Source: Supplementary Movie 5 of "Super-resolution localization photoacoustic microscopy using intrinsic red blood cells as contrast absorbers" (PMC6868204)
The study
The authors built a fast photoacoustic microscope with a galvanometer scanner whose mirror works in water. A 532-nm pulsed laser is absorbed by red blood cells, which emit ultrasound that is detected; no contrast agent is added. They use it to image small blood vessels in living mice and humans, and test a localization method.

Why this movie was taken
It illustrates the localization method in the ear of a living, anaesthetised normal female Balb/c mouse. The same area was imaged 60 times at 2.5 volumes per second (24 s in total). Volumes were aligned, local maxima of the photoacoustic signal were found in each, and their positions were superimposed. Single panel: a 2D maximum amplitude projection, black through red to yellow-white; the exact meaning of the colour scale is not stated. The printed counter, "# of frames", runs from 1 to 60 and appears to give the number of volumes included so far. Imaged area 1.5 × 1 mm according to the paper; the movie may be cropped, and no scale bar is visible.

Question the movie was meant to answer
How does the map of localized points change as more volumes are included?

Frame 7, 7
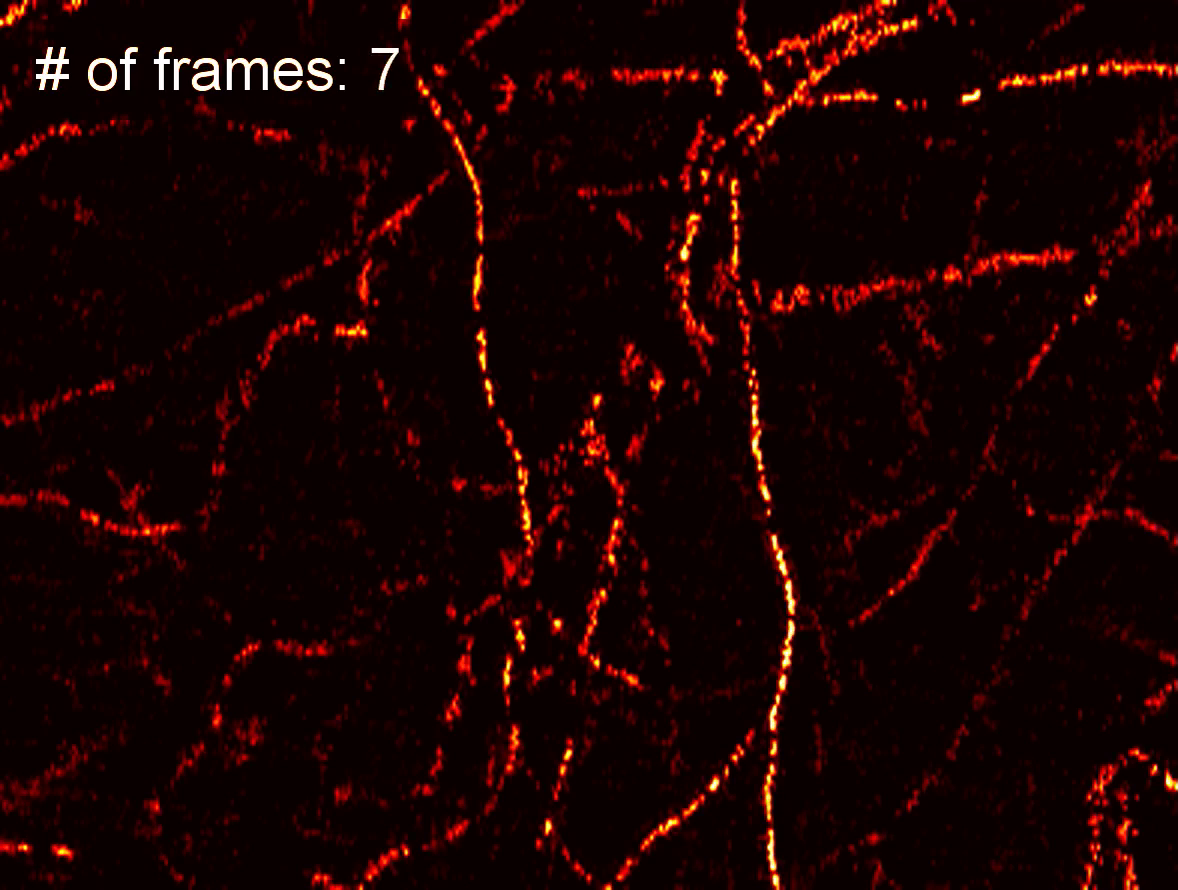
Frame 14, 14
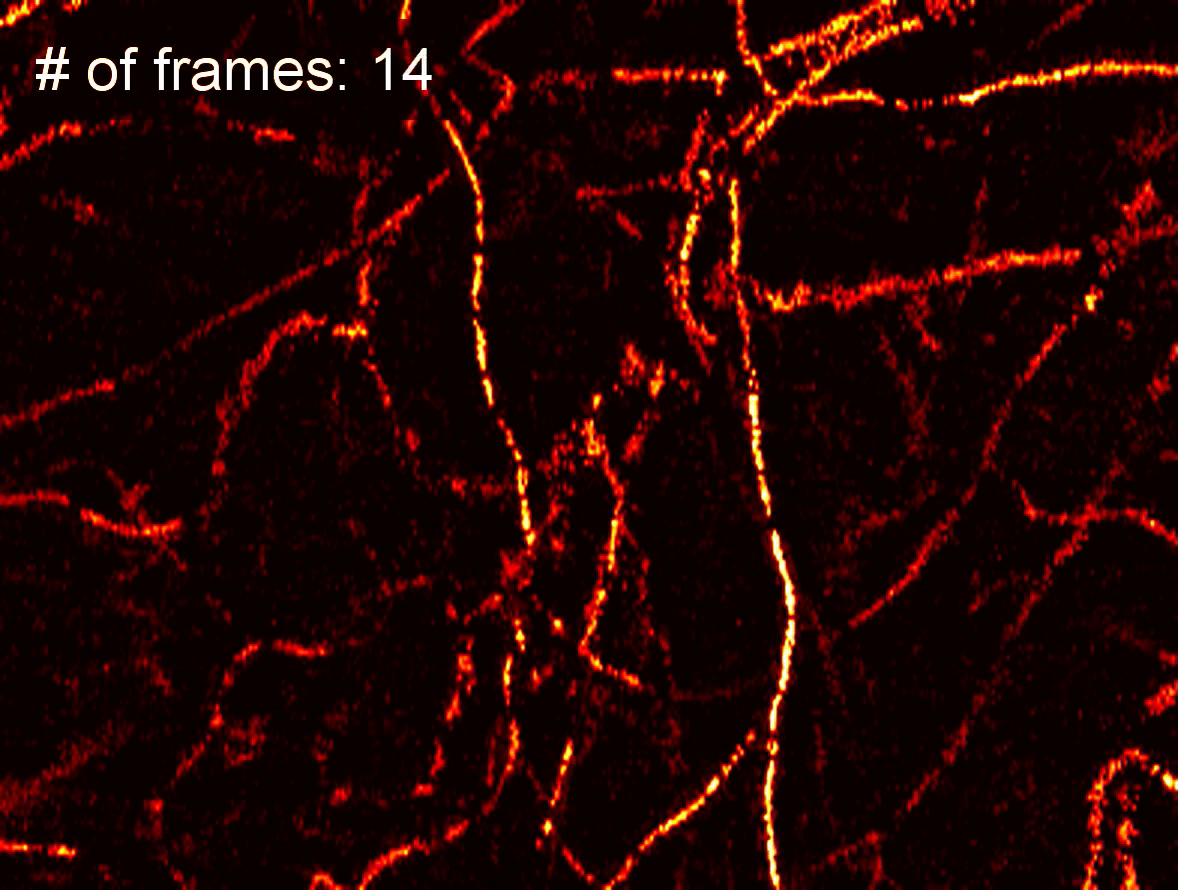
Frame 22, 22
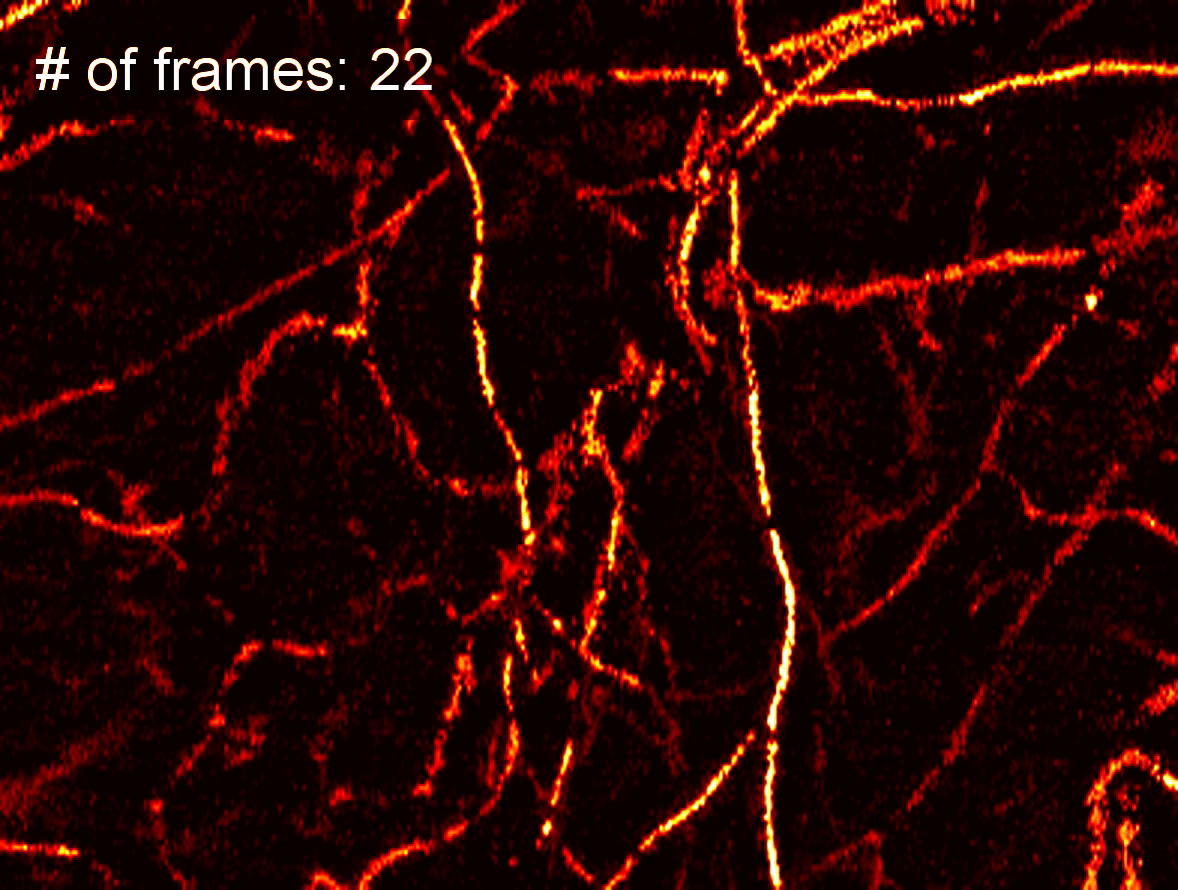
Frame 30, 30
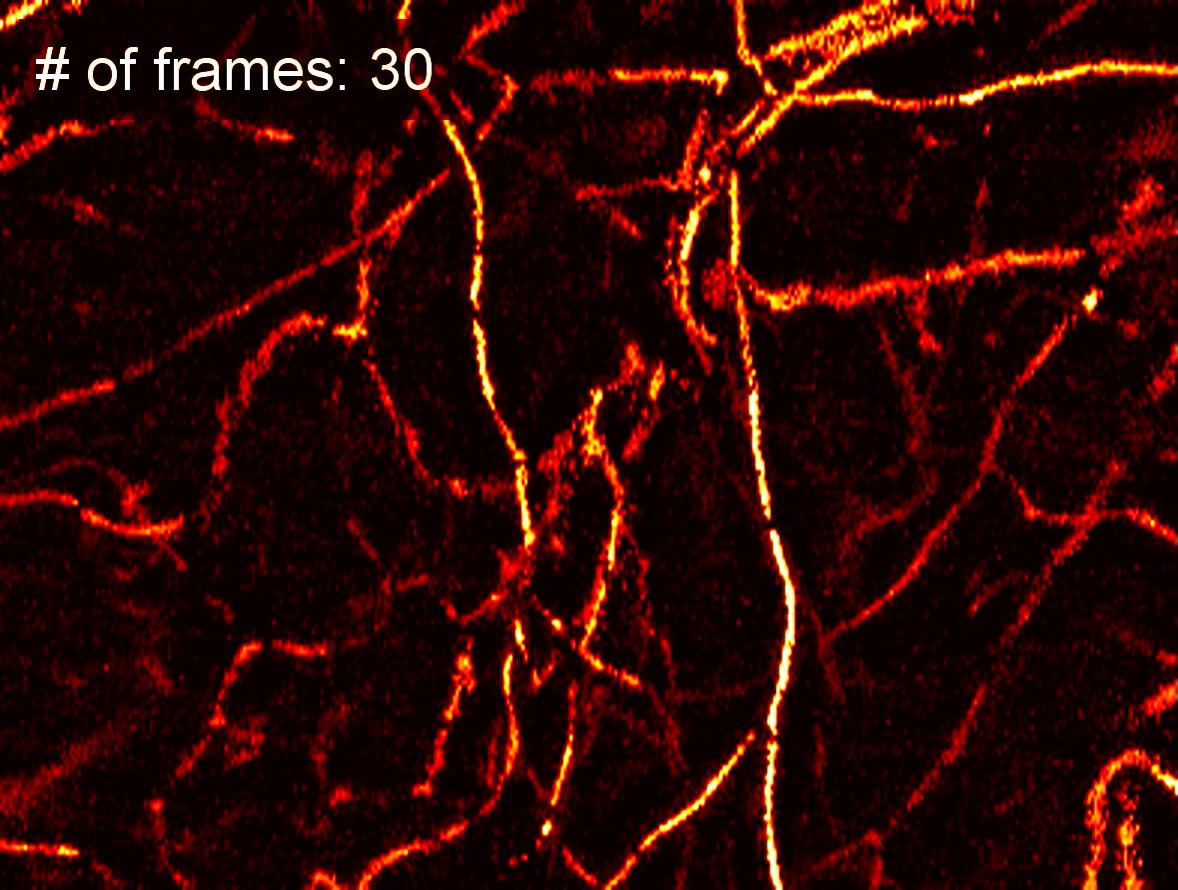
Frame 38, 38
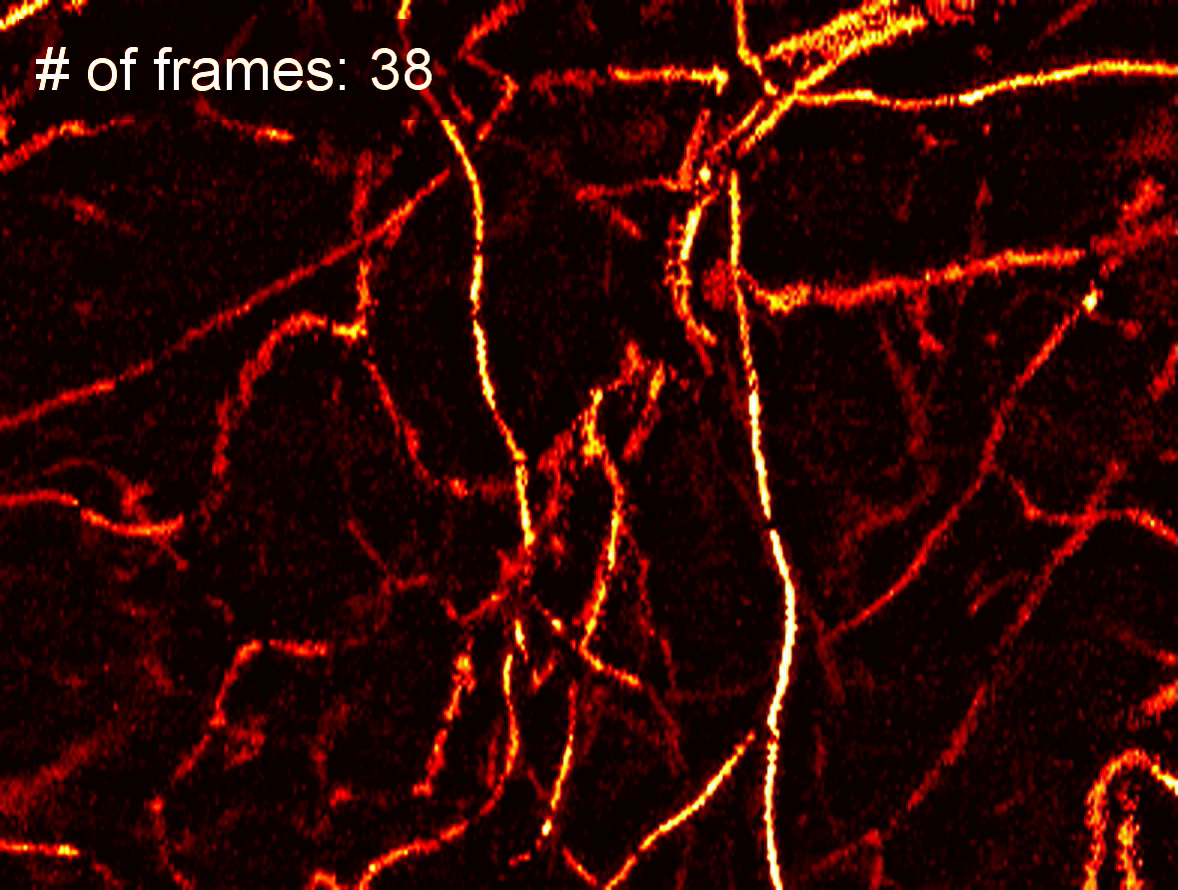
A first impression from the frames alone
A compact round patch of peaks fills in as a disc, not a line. Seen: speckles appear here by about frames 6 to 7, thicken into a disc by 14, and then keep nearly the same outline to frame 60. Nearly every other aligned signal forms a line. The notes do not describe this patch. It lies across the long vessel from the end of the transverse branch. Inference: the branch may pass over or under the long vessel and turn into the depth of the ear, so that a vertical vessel is projected end-on. A small capillary tuft around a hair follicle or gland is another possibility. Balb/c mice are albino, so melanin is an unlikely absorber. Against a vessel: a deep, defocused crossing could also scatter peaks into a disc.

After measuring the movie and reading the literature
Round patch is probably a bending vessel end
At one site in one mouse ear, red-blood-cell signals fill a compact patch about 30 by 45 micrometres instead of a line; rough 3D measurements put it near the depth of a broad vessel ending nearby, so it may be the end or bend of that vessel, but this was not proved.

The deciding tests could not be run: raw volumes, brightfield images and a second scan of the site are not available, and supplementary figures S9 and S10 were not seen. What follows concerns one site in one ear.

Most red-blood-cell signals in this map accumulate into lines that trace vessels. Beside the long vessel, opposite the end of a broad transverse branch, peaks instead fill a slightly oval patch of about 30 x 45 µm. I confirm it. It starts by frame 3, is half filled at frame 14 and has a stable outline at about frames 21-30, later than the first reader said. At frame 60 it is about ten times brighter than empty dermis, and neighbouring vessels are sharp, so noise or blurred alignment is not the cause. It is not the only round feature: it ranks second of 14 listed blobs.

The paper's rotating 3D movie allows a rough depth measurement. The patch is compact in 5 of 7 measured views; in the other two its width could not be separated from its surroundings. A camera fit to hand-picked landmarks in six views places it 10 +/- 9 µm in depth from the branch end and about 40 µm from the curved vessel's tip. The errors cover picking jitter only, and two of the six patch picks are ambiguous. A weak strand is seen between branch and long vessel in the 2D map. Against a join, the line from branch to patch drops to near background in 3 of 5 3D views, and the other two are uninformative.

My reading, inferred at about 55%, is that the branch crosses the long vessel in projection and ends or bends at the patch. The end-on vertical vessel was not seen; because photoacoustic microscopy can miss vertical walls, it is not excluded either. Part of the filled look probably comes from the method: wide vessels elsewhere also fill as bands, and the conventional image shows only dark-red fill here, with no disc. A pure rendering effect is the main rival, weakened by the empty gap just above. A capillary tuft is possible; no loop is resolved, and glands appear as shadows in a similar study.

The patch is printed unmarked in Fig. 5d and has a counterpart in Fig. 5e and Movies 6 and 7, which render the same volumes. The passages read do not mention it. There are no independent repeats. Vessels that cross and change depth are ordinary anatomy, so the interest is low.

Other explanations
1. Localization rendering effect, 20%: flat or defocused signal between two strong vessels breaks into random local maxima. For: the conventional image has only dark-red fill there, and the method speckles other wide vessels. Against: the gap directly above, also between both vessels, stays at 0.04, and the blob fits one depth within picking error. It may also act together with the leading explanation.
2. Separate small capillary tuft or follicle vessels, 14%. For: compact in 3D, fine spokes at early frames, no continuous join to the branch shown. Against: no loop or ring is resolved, and it lies near the branch depth. In another mouse-ear OR-PAM study glands appear as shadows (PMC5854068). Not excluded.
3. Connection to the curved vessel, 6%: they overlap in projection at frames 91-95, but the curved tip is 40 +/- 13 µm away in depth.
4. Noise or registration smear, 2%: ten times background, sharp neighbours, no drops in accumulation.
5. Melanin: unlikely in an albino strain (established knowledge); untested. Remaining about 3%: unassigned.

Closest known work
Nearest: PMC6868204 (opened), the source itself; the same data, with the patch displayed but not commented on in the passages read.
PMC5854068 (opened at passages): OR-PAM of mouse ear with depth coding; small vessels overlie deeper larger ones, glands seen as shadows. Same tissue and layered crossings; no localization and no round patch in those passages.
PMC9095876 (opened at passages): later label-free localization OR-PAM of mouse ear, 60-frame dense maps and depth-coded images; no round patch discussed in the passages read.
PMC7961824 (opened at passages): OR-PAM mouse-ear segmentation; nothing on end-on vessels there.
Searches on vertical or end-on vessels and follicle vessels returned no direct match; a limited search of titles and abstracts. Left as new: only the description of one filled patch in one localized map; vessels that cross and change depth are ordinary anatomy (established knowledge).

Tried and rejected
Noise and registration smear were rejected by background boxes and sharp neighbours. The first camera fit had a bad tip landmark (5.3 px rms), repicked in a check. Depth of the long vessel could not be recovered for lack of good landmarks. Edge-on views (frames 100-102) are too crowded to isolate the patch. Patch height at negative tilt was not measured because the curved vessel overlaps. Profiles for a 3D join failed to show continuity. A blob script failed on a library argument and was rerun.

